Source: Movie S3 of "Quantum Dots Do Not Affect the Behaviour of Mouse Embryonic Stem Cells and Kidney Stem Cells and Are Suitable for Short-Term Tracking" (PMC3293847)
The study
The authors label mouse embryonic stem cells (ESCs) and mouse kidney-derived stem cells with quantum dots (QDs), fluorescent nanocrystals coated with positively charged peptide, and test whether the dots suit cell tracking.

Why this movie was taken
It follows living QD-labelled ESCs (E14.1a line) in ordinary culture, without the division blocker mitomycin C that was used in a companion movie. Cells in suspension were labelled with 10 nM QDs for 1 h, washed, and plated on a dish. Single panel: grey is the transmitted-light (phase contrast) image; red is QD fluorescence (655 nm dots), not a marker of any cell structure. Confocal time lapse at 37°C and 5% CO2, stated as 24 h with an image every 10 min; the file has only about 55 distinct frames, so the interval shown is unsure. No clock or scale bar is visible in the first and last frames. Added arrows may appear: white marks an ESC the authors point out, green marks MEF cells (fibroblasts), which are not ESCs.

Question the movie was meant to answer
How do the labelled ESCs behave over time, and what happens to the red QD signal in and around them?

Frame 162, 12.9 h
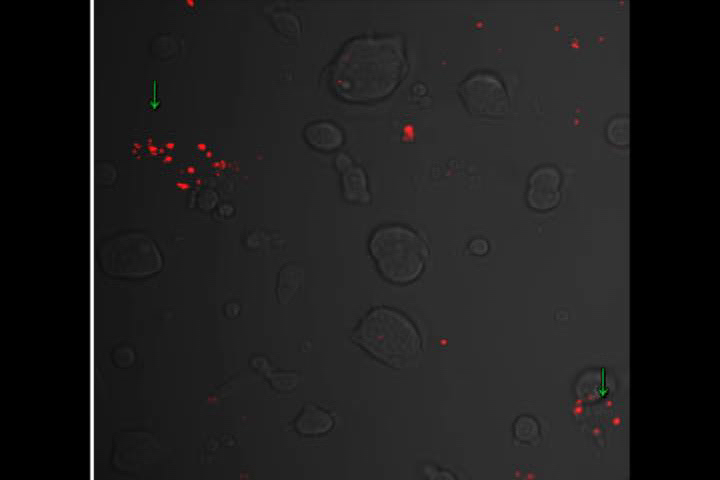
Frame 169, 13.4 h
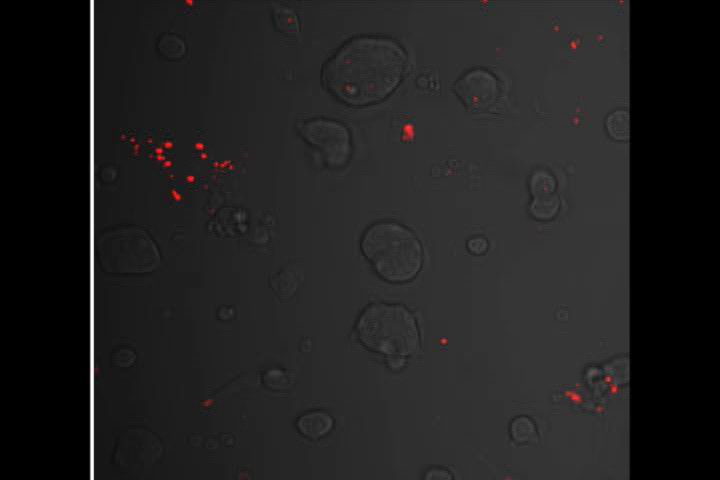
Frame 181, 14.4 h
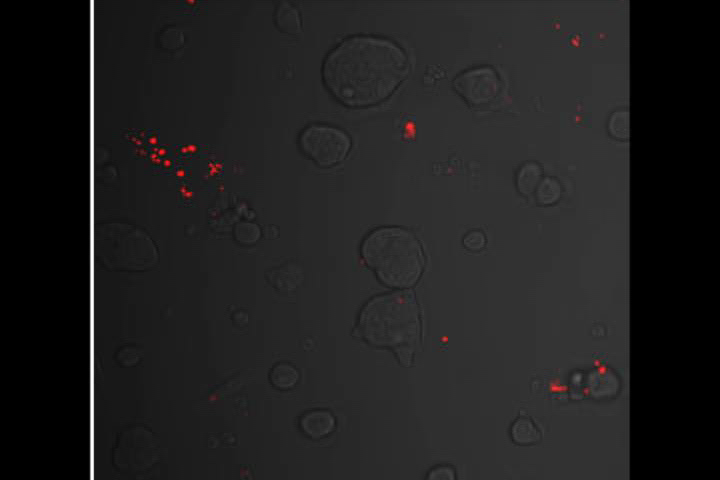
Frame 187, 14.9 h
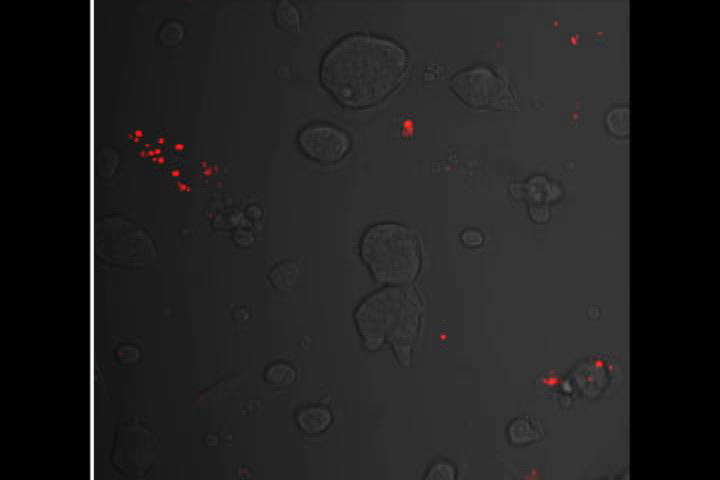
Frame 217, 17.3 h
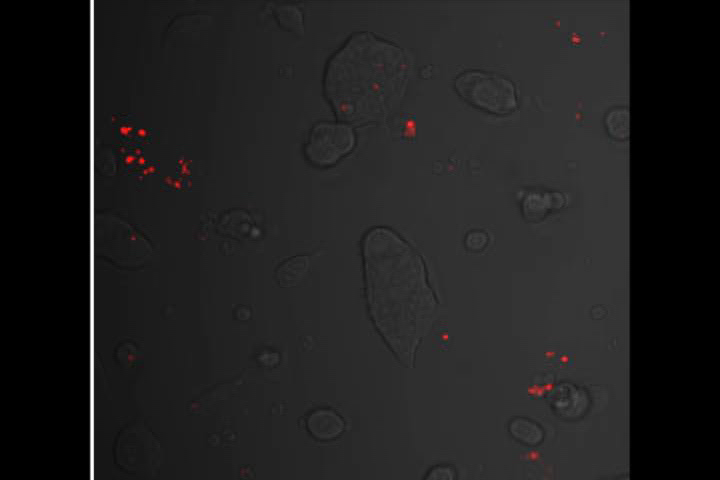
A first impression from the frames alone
A dim labelled remnant stays on the dish after a blebbing ESC, a possible route for dot loss by shed fragments. Frames: faint puncta overlie this neighbour from about 8 to 11 h. It blebs into a granular knot with fragments between about 12.4 and 14.9 h. From about 13.4-14.4 h a dim punctum sits at its edge among small granular bodies. While the compact cell reshapes and ends up clearly separate on the other side, the punctum and its small ring-like debris stay near the same spot until about 22.6 h, then fade. Inference: the ESC may lose label packaged in blebs or fragments that stick to the dish, not only by exocytosis or dilution. It fits the contrast in this movie: constantly blebbing ESCs hold little visible label, while smoothly migrating MEFs keep theirs. The main alternative is a vesicle or membrane scrap left by the retreating MEF, which overlapped this cell.

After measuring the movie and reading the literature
Faint dot label left in stem-cell debris
In one event, a mouse stem cell bursts into blebs and a faint dot-labelled speck travels with the debris for about nine hours, but a second cell joins the knot and a labelled fibroblast lies close by, so the movie does not show a living cell shedding its label.

Can an embryonic stem cell lose quantum dots by shedding fragments? This movie cannot show it. It has no death marker, membrane dye, z-stack or unlabelled control, and tracking the label from the cell into the debris failed at frames 145-163. What remains is one event.

Beside the migrating fibroblast, a smooth round cell overlain by faint red (frames 109-139) turns into a knot of blebs and granules between frames 151 and 157, about 12 h. From frame 167 a dim red punctum sits on the small bodies, in 18 of 20 distinct images to frame 278. Single images do not convince: only 1 of 20 peaks passes the maximum of a background patch. Persistence on one moving object does.

Three parts of the first reading fail. The punctum moves about 42 pixels, with drift up to about 5, and is left behind by the compact cell only late. It does not fade gradually: it is near its usual brightness at frame 272 and gone by 285-290 while grey debris remains, so focus could explain it. And a second round cell enters the knot between frames 163 and 188, after which a single compact cell is seen. That cell may be the newcomer, and the debris the corpse.

I favour fragmentation, probably by death, with the cell's own dots left in the debris (about 55% for own label, 45 points of it for a dying cell). A second faint spot on another bleb in two images supports this, as do three red remnants or labelled debris in Movie S4. The chief rival, about 30%, is a fibroblast vesicle: the punctum first appears about 18 pixels from strong fibroblast red. Against that, the fibroblast left no stationary red elsewhere in its vacated zone in 4 of 4 images at frames 200-254. Shedding by a living cell gets about 10%; two of two other fragment events carried no consistent label.

The paper does not mention this event. It reports no excretion or release and dead cells that keep dots, and its medium assay was centrifuged, so debris on the dish was probably not counted. Pi et al. reported the same fast loss in stem cells and retention in fibroblasts, citing degradation or excretion. Apoptotic blebbing of plated human stem cells is known. What is new is one ambiguous instance without mitomycin or DMSO. Fibroblast-free cultures with a membrane dye, a death marker and z-stacks would test it.

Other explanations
1. MEF residue or a MEF vesicle caught by the debris (about 30%). FOR: the punctum first appears about 18 px from strong MEF red, with a weaker MEF spot just above it; the MEF overlapped the cell for hours, so dots over the cell may be MEF dots. AGAINST: no stationary red was left elsewhere in the vacated zone (x>205) in 4 of 4 images at frames 200-254; the same detector did find the punctum itself at 170 and 188. Red is again found in the zone at 278 and 302, when the MEF extends back.
2. A living ESC sheds label in blebs (about 10%, included in the 55% above). FOR: a compact cell persists and separates from the debris. AGAINST: a second cell joins the knot at 167-188, so the survivor need not be the blebbing cell; 0 of 2 other fragment events carried consistent red: the body from the central colony (frames 33-79) and the granules beside the upper colony (from about 121).
3. Free aggregate stuck to debris (about 9%). FOR: old debris near (450,165) carries dim red throughout. AGAINST: no red spot seen at that place before the event.
4. Compression artefact or autofluorescence (about 6%). FOR: chroma is blocky and dim; 19 of 20 peaks lie below the background patch maximum. AGAINST: 18 of 20 images on a moving object. Autofluorescence needs an unlabelled control, which does not exist here.

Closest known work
Nearest: PMC3293847 (source, opened): dead ESCs keep dots and DMSO debris carries dots. What is left as new is only one followed instance, without mitomycin C or DMSO, of dim label in debris beside an ESC. PMC2876065, Pi et al. 2010 (passages opened): same 655 nm kit; ESCs lose dots fast while MEFs keep them, attributed to degradation or excretion, with dots in the supernatant. Same ESC/MEF contrast; the passages read describe microscopy, flow cytometry and electron microscopy, not fragments followed in time, and the supernatant was filtered at 0.22 um. PMC6414319 (passages opened): dynamic and apoptotic blebbing in freshly plated human ESCs; no dots in the passages read. PMC5133614 (abstract only): melanosome transfer by vesicles tied to membrane blebbing; different cell and cargo. PMC8305565 (abstract only): MSCs do not lose iron-oxide or Zr labels through extracellular vesicles; different label and cell.

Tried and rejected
Repeated images: 302 frames hold about 53 distinct images, so counts use distinct images, about 27 min apart if the film spans 24 h. Drift: checked on fixed aggregates; cannot make the 42 px motion. Single-frame significance: rejected as evidence, 1 of 20 above the patch maximum. MEF residue as a habit: none left in 4 of 4 images at frames 200-254. Replicates: 2 other fragment events, neither with consistent label. Tracking from the cell's own puncta to the debris punctum: failed at frames 145-163. 'Blebbing ESCs hold little label because they bleb': not testable here, since uptake, focus and division differ. Automatic segmentation merged cell and debris before about frame 272, so those centroids are rough.

